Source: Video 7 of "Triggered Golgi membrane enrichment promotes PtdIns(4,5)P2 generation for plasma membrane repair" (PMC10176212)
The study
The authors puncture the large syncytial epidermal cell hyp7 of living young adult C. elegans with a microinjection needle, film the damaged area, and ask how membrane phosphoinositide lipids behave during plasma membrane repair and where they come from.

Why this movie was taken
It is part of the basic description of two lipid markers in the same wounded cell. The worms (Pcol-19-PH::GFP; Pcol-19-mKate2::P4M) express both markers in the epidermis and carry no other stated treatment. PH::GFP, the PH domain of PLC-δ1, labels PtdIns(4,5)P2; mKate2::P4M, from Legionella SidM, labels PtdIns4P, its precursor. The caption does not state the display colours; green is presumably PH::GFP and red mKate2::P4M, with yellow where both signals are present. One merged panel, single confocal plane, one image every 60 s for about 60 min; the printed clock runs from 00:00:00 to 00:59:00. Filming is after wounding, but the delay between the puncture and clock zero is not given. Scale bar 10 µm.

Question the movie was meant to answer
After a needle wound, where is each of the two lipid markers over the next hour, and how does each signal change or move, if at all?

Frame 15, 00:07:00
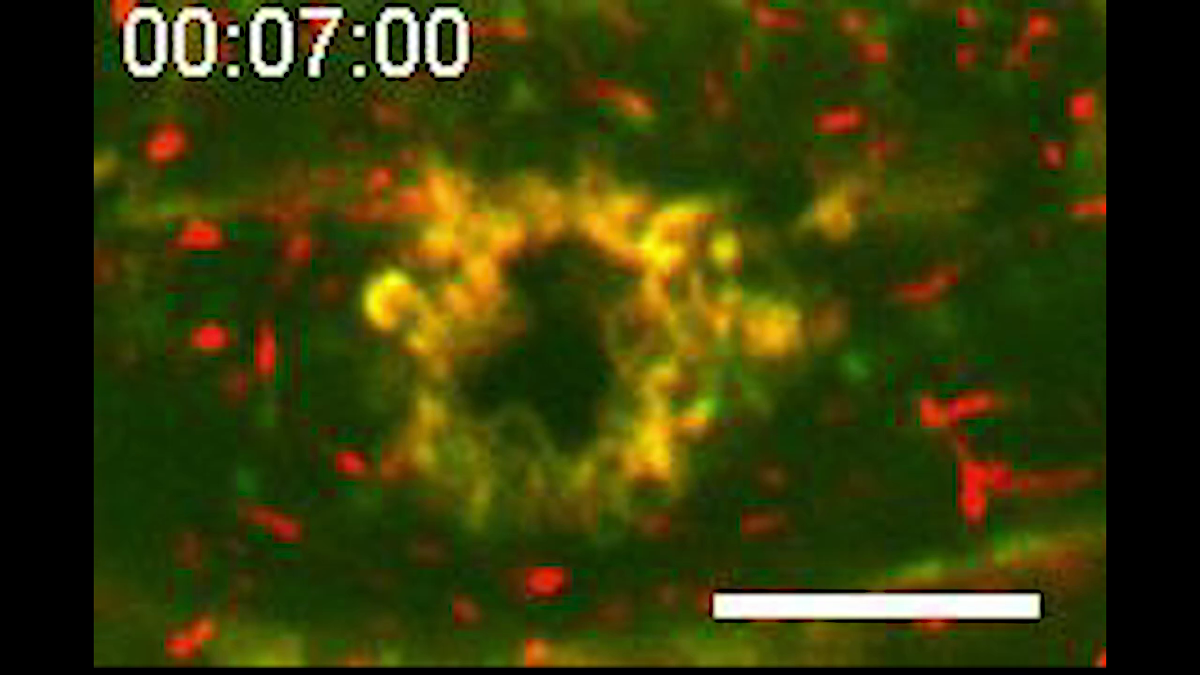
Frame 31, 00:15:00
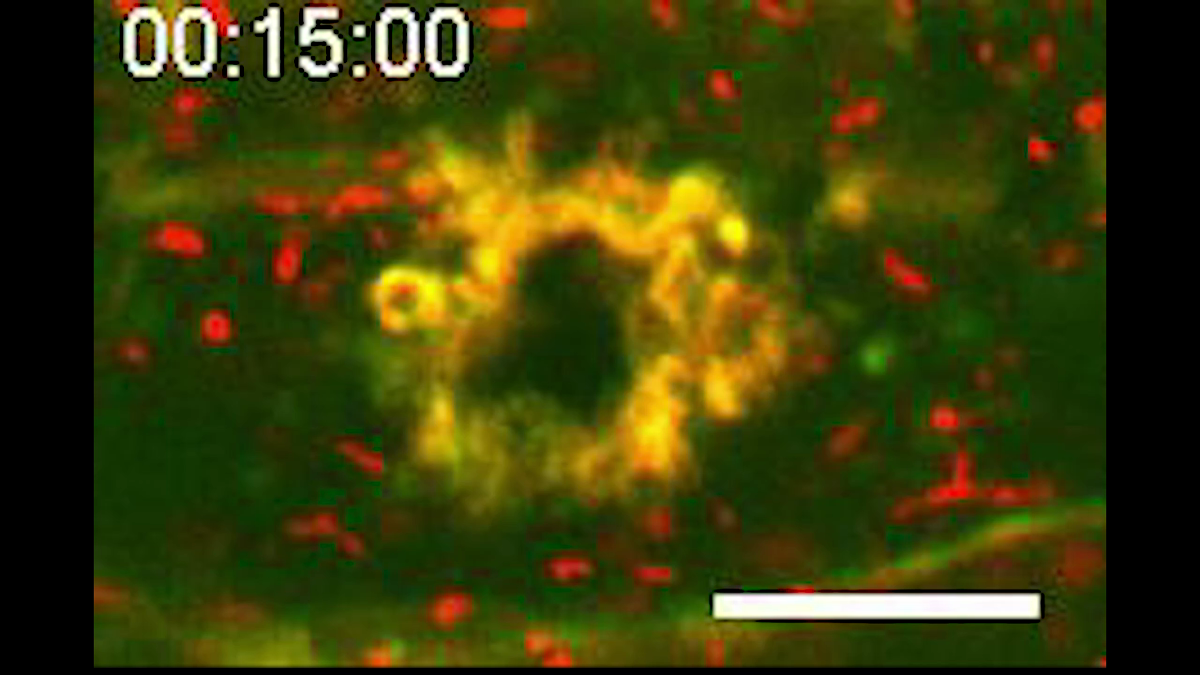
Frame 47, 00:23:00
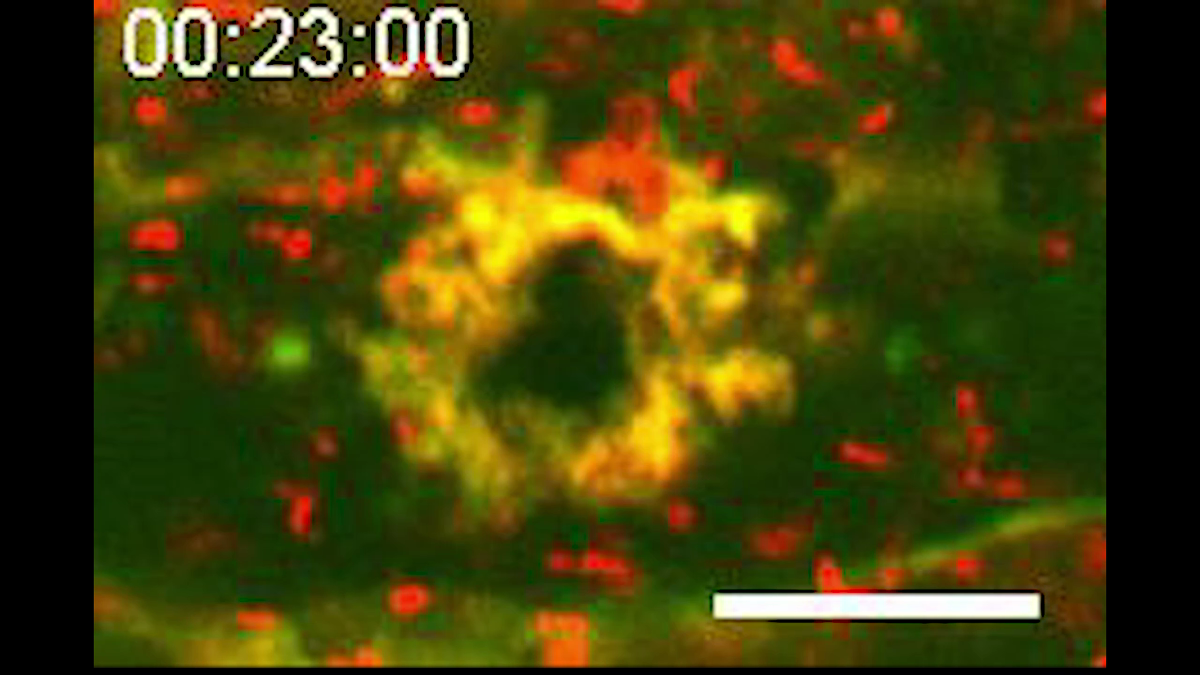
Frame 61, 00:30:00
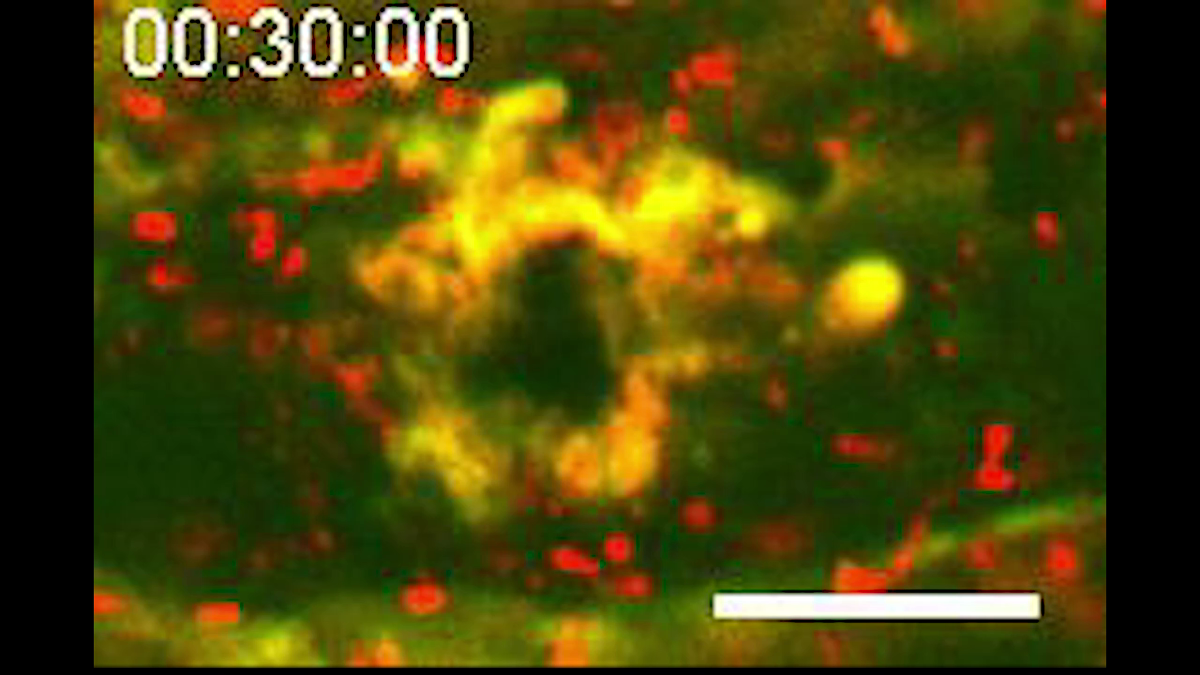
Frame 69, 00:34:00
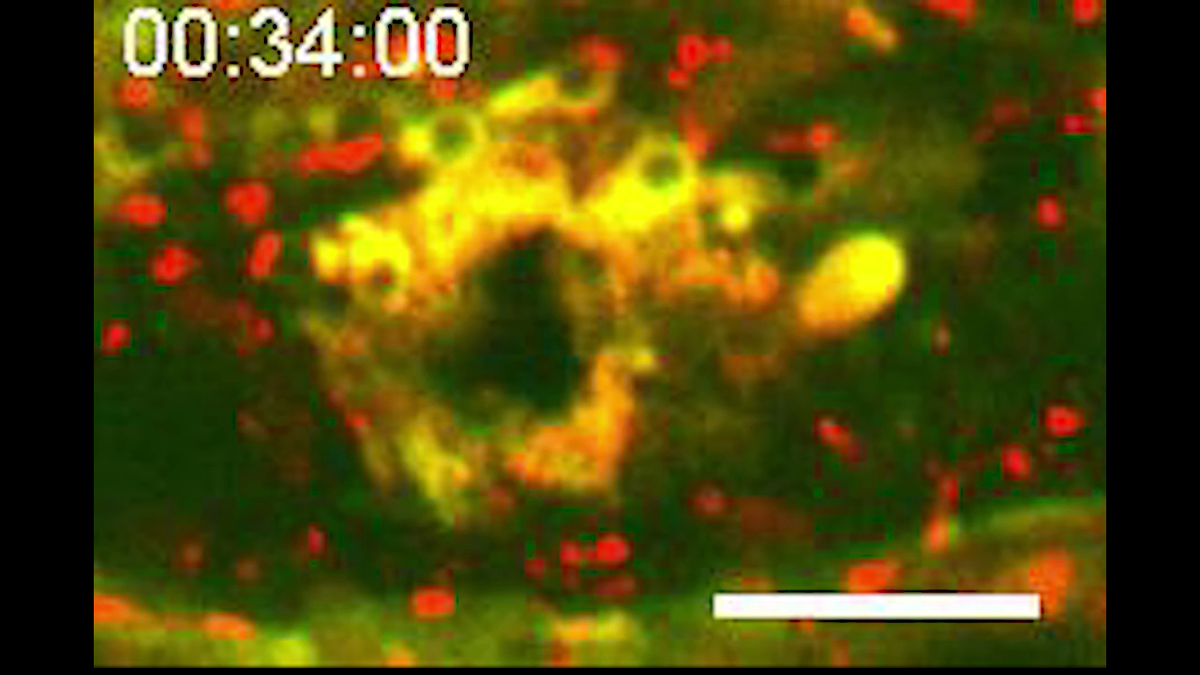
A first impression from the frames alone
PH::GFP-rich, P4M-poor bodies lie next to places where dual-marker membrane later builds up. Seen: one round PH::GFP body is distinct beyond one flank from 12-13 min, and the dual-marker flank body emerges about 1-2 µm from it at 24-26 min. A second PH::GFP body appears beyond the opposite flank by about 18-21 min, and rim membrane beside it brightens in both markers at 25-27 min as it fades. That is two of two, and the order is opposite to the strand. Inference: these bodies could be internalised or folded plasma membrane, or PtdIns(4,5)P2 platforms that seed later accumulation. No fusion is visible and two cases may be coincidence.

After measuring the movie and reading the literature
Dots near wound: no evidence they seed repair
Two green-marked dots beside one wounded worm skin cell are real, but in neither case does the movie show that they prepare the ground for later membrane build-up; one dot and a nearby patch of wound rim lost their PtdIns(4,5)P2 signal while a weaker PtdIns4P signal stayed, for a cause that was not tested.

First, the limits. Whether PH-rich spots lie nearer to later accumulations than chance could not be decided: my Video 6 test fails to detect seeding that I planted in it, so it speaks neither for nor against. Depth, membrane identity and enzyme were not tested; there is one wound, one plane and one image per minute.

Seen: two round PH::GFP bodies beside the wound, both real. The right one runs from about 7 to 28 min. The left one appears by 18-19 min and peaks at 23-24 min. In 0 of 2 cases does a later accumulation touch or fuse with them. On the right, the flank body traces back to a P4M-dominant bud on the rim, 2.7 µm away at 18 min; it passes at 1.65 µm with P4M leading PH, the paper's own order. On the left, the rim patch, about 3.3 µm away, brightens but is only transient.

The plain reading is that these are ordinary PtdIns(4,5)P2-rich membrane spots. Unwounded hyp7 is full of them (Fig. S1C), the source paper saw no recruitment of neighbouring PH puncta, and earlier work describes static membrane domains that coincide with folded meisosomes. Identity is inferred. Some measurements point the other way: in Video 6 the side with more early spots gained more dual signal, two of four distance-matched rings put accumulation slightly closer to spots, and one ring in Video 2 did so against rotated controls. I therefore say "no evidence for seeding", not "no seeding".

One detail the first reader missed: the left body does not simply fade. PH drops from 120 to zero over 24-29 min while red signal at the same place declines less, 78 to about 60; centres coincide at 24-26 min. The neighbouring rim patch loses all its PH 2-3 min later and keeps about 40% of its red. PH rises in the flank body in the same minutes, so bleaching is unlikely. The right body shows no such change. That is 2 of 3 structures in one wound. It could be local turnover of PtdIns(4,5)P2 to PtdIns4P; enzymes that keep PtdIns(4,5)P2 off endosomes are known in C. elegans. It could equally be mobile P4M puncta arriving as the PH membrane leaves the plane. An automatic search gave no usable answer: the strict setting misses the left body, the loose one is biased.

Z-stacks every 5-10 s, with and without ocrl-1/unc-26 knockdown, would decide.

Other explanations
1. Platform that seeds accumulation: about 12%. For: two neighbours in V7 and the side and V2 results above. Against: the flank body was P4M-led and already present; the left patch vanished. The spacing tests neither support nor exclude it.

2. Internalised membrane losing PtdIns(4,5)P2 while PtdIns4P remains, left body: about 35%. For: co-centred signals at 24-26 min; G falls to zero while R persists. Against: the right body left no clear P4M spot; R in both structures falls too.

3. Mobile P4M punctum arriving as the PH body leaves the plane, left body: about 45%. For: several P4M puncta within 1-2 µm by 30-31 min; single plane; 60 s interval; the red peak in the rim box also moves. Against: the centres coincide for three frames.

4. Global bleaching or focus loss: about 5%. Flank-body G rises 67 to 199 over 25-29 min. The rim control disc of a check fell off the tissue and is not used.

5. Compression artefact creating the bodies: under 3%; each lasts 8-20 unique frames.

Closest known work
Nearest: PMC10176212 (source, opened). Same cells and markers; PH puncta with little P4M, no recruitment of neighbouring puncta, P4M before PH. What is left as new: only the loss of PH with P4M remaining in one body and one rim patch of one wound.

PMC7043892 (Taffoni 2020, opened at passages): PH-PLCδ1 marks static membrane domains in hyp7 that vanish and reorganise near a laser wound, then vesicles appear. One lipid, seconds to minutes.

PMC10010689 (Aggad 2023, opened at passages): these domains colocalise strongly with meisosomes, folded membrane. No such wound assay.

PMC8523718 (opened at passages): C. elegans OCRL-1, UNC-26, PDZD-8 and TEX-2 keep PtdIns(4,5)P2 off endosomes. A possible route for PH loss; embryos, no wounds.

PMC4358339 (abstract opening only): OCRL in clathrin uncoating, human cells.

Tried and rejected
- Spacing in V6. The simple comparison put accumulation farther from PH spots (3.73 against 2.60 µm); matched for distance it is mixed. Gain at spots was below matched points (5.1 against 14.7), but the P4M-spot control was also below (19.2 against 25.1). Ring gain 10.6, null 13.5 (10.6-16.5); gain planted beside 10-80% of spots was not detected either. So V6 does not count against seeding.
- V2 spacing: conflicting and confounded, because early spots include rim membrane.
- Conversion search at the first threshold, V6: 37 of 130, chance 39.6. The same threshold misses the left body in V7 (45 of 70, chance 43.4), so this null does not count.
- At a looser threshold it finds the left body and rejects the right one; then V7 gives 75 of 115 (chance 63.8, 95% limit 71) and V6 60 of 153 (chance 46.7, 95% limit 55). This excess is not evidence: the threshold was chosen afterwards and lets spots that already hold P4M count as hits.
- V7 spot census: image-edge artefacts.
- Red patch at top rim, 20-24 min: no conversion shown.
- V3 viewed only; V4, V5, V8, V9, V10 not opened.

